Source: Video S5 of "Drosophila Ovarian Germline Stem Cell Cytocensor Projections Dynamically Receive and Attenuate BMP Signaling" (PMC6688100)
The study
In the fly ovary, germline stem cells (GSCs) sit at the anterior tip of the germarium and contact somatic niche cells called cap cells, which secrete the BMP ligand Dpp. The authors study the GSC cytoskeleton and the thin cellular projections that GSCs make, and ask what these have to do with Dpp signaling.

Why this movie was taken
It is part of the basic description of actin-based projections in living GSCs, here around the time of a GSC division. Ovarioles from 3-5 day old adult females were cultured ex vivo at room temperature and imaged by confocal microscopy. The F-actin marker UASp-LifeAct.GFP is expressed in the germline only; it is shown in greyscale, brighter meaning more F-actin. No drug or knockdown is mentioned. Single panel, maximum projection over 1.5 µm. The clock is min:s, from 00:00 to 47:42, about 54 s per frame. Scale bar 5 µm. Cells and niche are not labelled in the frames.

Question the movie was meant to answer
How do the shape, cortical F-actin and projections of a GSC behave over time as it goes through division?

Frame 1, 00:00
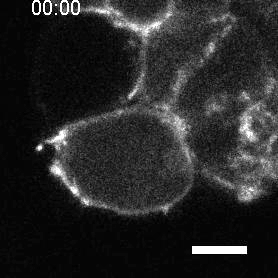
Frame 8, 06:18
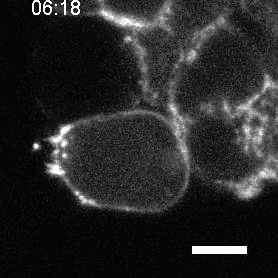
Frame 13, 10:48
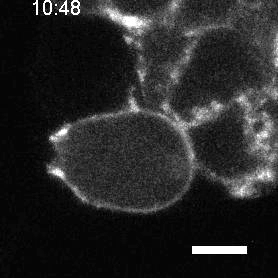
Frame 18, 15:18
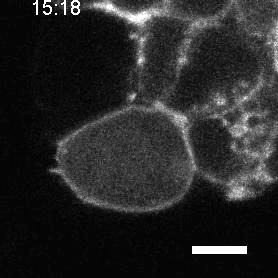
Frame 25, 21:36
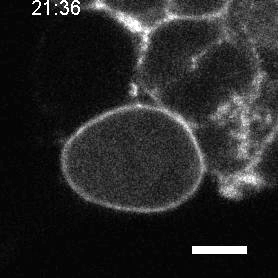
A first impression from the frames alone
Niche-side actin sites are lost before mitosis and return at nearly the same places in the daughter, starting before the furrow closes. Seen: the mother has dense LifeAct at a pole patch and a smaller flank thickening. Both are absent from the smooth cortex around 19:48-24:18. Foci reappear from about 27:54-28:48 within about 1 µm of the old sites, while the neck is still open, then strengthen and persist. Inference: something that LifeAct does not show, such as niche adhesions, receptors or cap-cell structures, may hold position through mitosis and re-seed actin polarity. This would let one daughter inherit niche-directed architecture before the two cells separate. One cell and a thin slab, so cause is open.

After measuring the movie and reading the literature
Stem cell actin spots return after division
In the one dividing fly ovary stem cell filmed, the actin patches facing the niche vanish as the cell rounds up and three come back within about 1 µm of their old places just before the cleavage furrow looks closed, but only two of the three last, another patch forms elsewhere, and the lasting match is no closer than chance could give.

A germline stem cell in the fly ovary carries dense actin where it touches the niche. The first reader saw these patches vanish before division and return near the same places. That is real in the one division filmed, but the proposed memory is not established.

What speaks against it comes first. Three old sites existed; two recover lastingly. The third, as bright as its neighbour in the mother, returns briefly and then fades or shifts poleward. A strong top focus settles where only weak or brief signal stood before. The lasting foci are no closer to old sites than random placement gives (p 0.09-0.25). No other movie shows a sampled stem cell division, and neither cap cells nor adhesions are labelled.

What is seen is clear enough. The mother's three peaks fade, the pole patches mostly between 10:48 and 15:18. At 18:54-26:06 the same detector finds none, and cortex variation falls threefold. The outline stays sharp, so disassembly is likelier than drift out of the slab, though 1.5 µm of depth cannot exclude it. Flank and lower-pole foci return at 27:00-28:48, while the apparent neck is 4-5 µm wide, about three frames before it looks closed. Old and new peaks lie 0.40, 0.66 and, briefly, 0.89 µm apart. Counting the unmatched top focus, that early three-site match has p 0.02-0.06, but the test was devised after looking.

The plainest account is that cap cells stay put and actin rebuilds where the daughter touches them. Figure S3B places a cap cell between the two old pole patches, and the source's Figure 2D draws filopodia around a cap cell's edges. The failed upper site fits this poorly. A physical remnant is the livelier alternative: a faint spot lies outside the cell near the old upper site before and after division. But it drops almost to control level at f29-31, belongs to the site that fails to last, and may be another germ cell's.

The source text already reports collapse and rapid return on renewed cap-cell contact, and Figure S3B puts arrowheads on both returning foci with the furrow open. It does not compare positions in what I read. Retraction-fibre memory is established in cultured cells. What is left as new is a position measurement in one cell.

The deciding test is full-volume imaging of several divisions with cap-cell and E-cadherin labels, comparing new foci with old foci and with other points on the same contacts.

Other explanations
R1. Adhesion or retraction-fibre memory (the first reader's idea made concrete). About 20%. For: spikes at the poles last to f19-20; a spot near the old upper site before and after division; early three-site match. Against: the spot nearly vanishes at f29-31; the site with the spot is the one whose patch does not last; no remnant seen at lower pole or flank; lasting match not beyond chance; spot may belong to another germ cell.

R2. Chance landing on a short arc. About 15%. For: lasting foci p 0.09-0.25. Against: early foci p 0.02-0.06, but post hoc.

R3. Patches left the 1.5 µm slab. About 5% as full cause. For: thin projection, other daughter loses contrast, neighbours change. Against: three patches fade within the same few frames while the cortex stays sharp. The interior rise from about 45 to 59 over f13-20 is weak support for disassembly, as it could be nuclear entry.

R4. Bleach correction or saturation. Under 1%.

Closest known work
Nearest: PMC6688100 (source; passages, Fig 2 and Fig S3 opened): same cell, same collapse and return. New here: only the position measurement, the loss of one site, and timing against the furrow, all in one cell.

Nearest for the idea: PMC7614879 (passages opened): in MCF10A cells retraction fibres and persisting adhesions guide daughters back into the mother's footprint. Same principle; differs in culture substrate versus living niche cells.

PMC7941016 (passages opened): same lab's protocol, reuses Fig S3 stills; no positional claim in the passages read.

PMC3389017 (passages opened): Rac active at the niche interface of this stem cell; no actin patches followed through division in the passages read.

PMC8489027 (passages opened): live GSC division with spectrosome and centrosome markers; no actin patch return in the passages read.

Abstract only: PMC10104879, PMC9106588, PMC7521479, PMC2930853.

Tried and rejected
Registration on neighbouring germ cells: unusable after f25. Whole-profile correlation as evidence of memory: p = 0.15. Lasting foci as evidence of memory: p 0.14-0.20. External spot as a continuous retraction remnant: near control level at f29-31. Only the niche-side daughter makes foci: the other daughter shows a peak near (232,153) at f35, so dropped. Repeat in other movies: 0 sampled GSC divisions. Literature searches found nothing closer, in open-access titles and abstracts only.

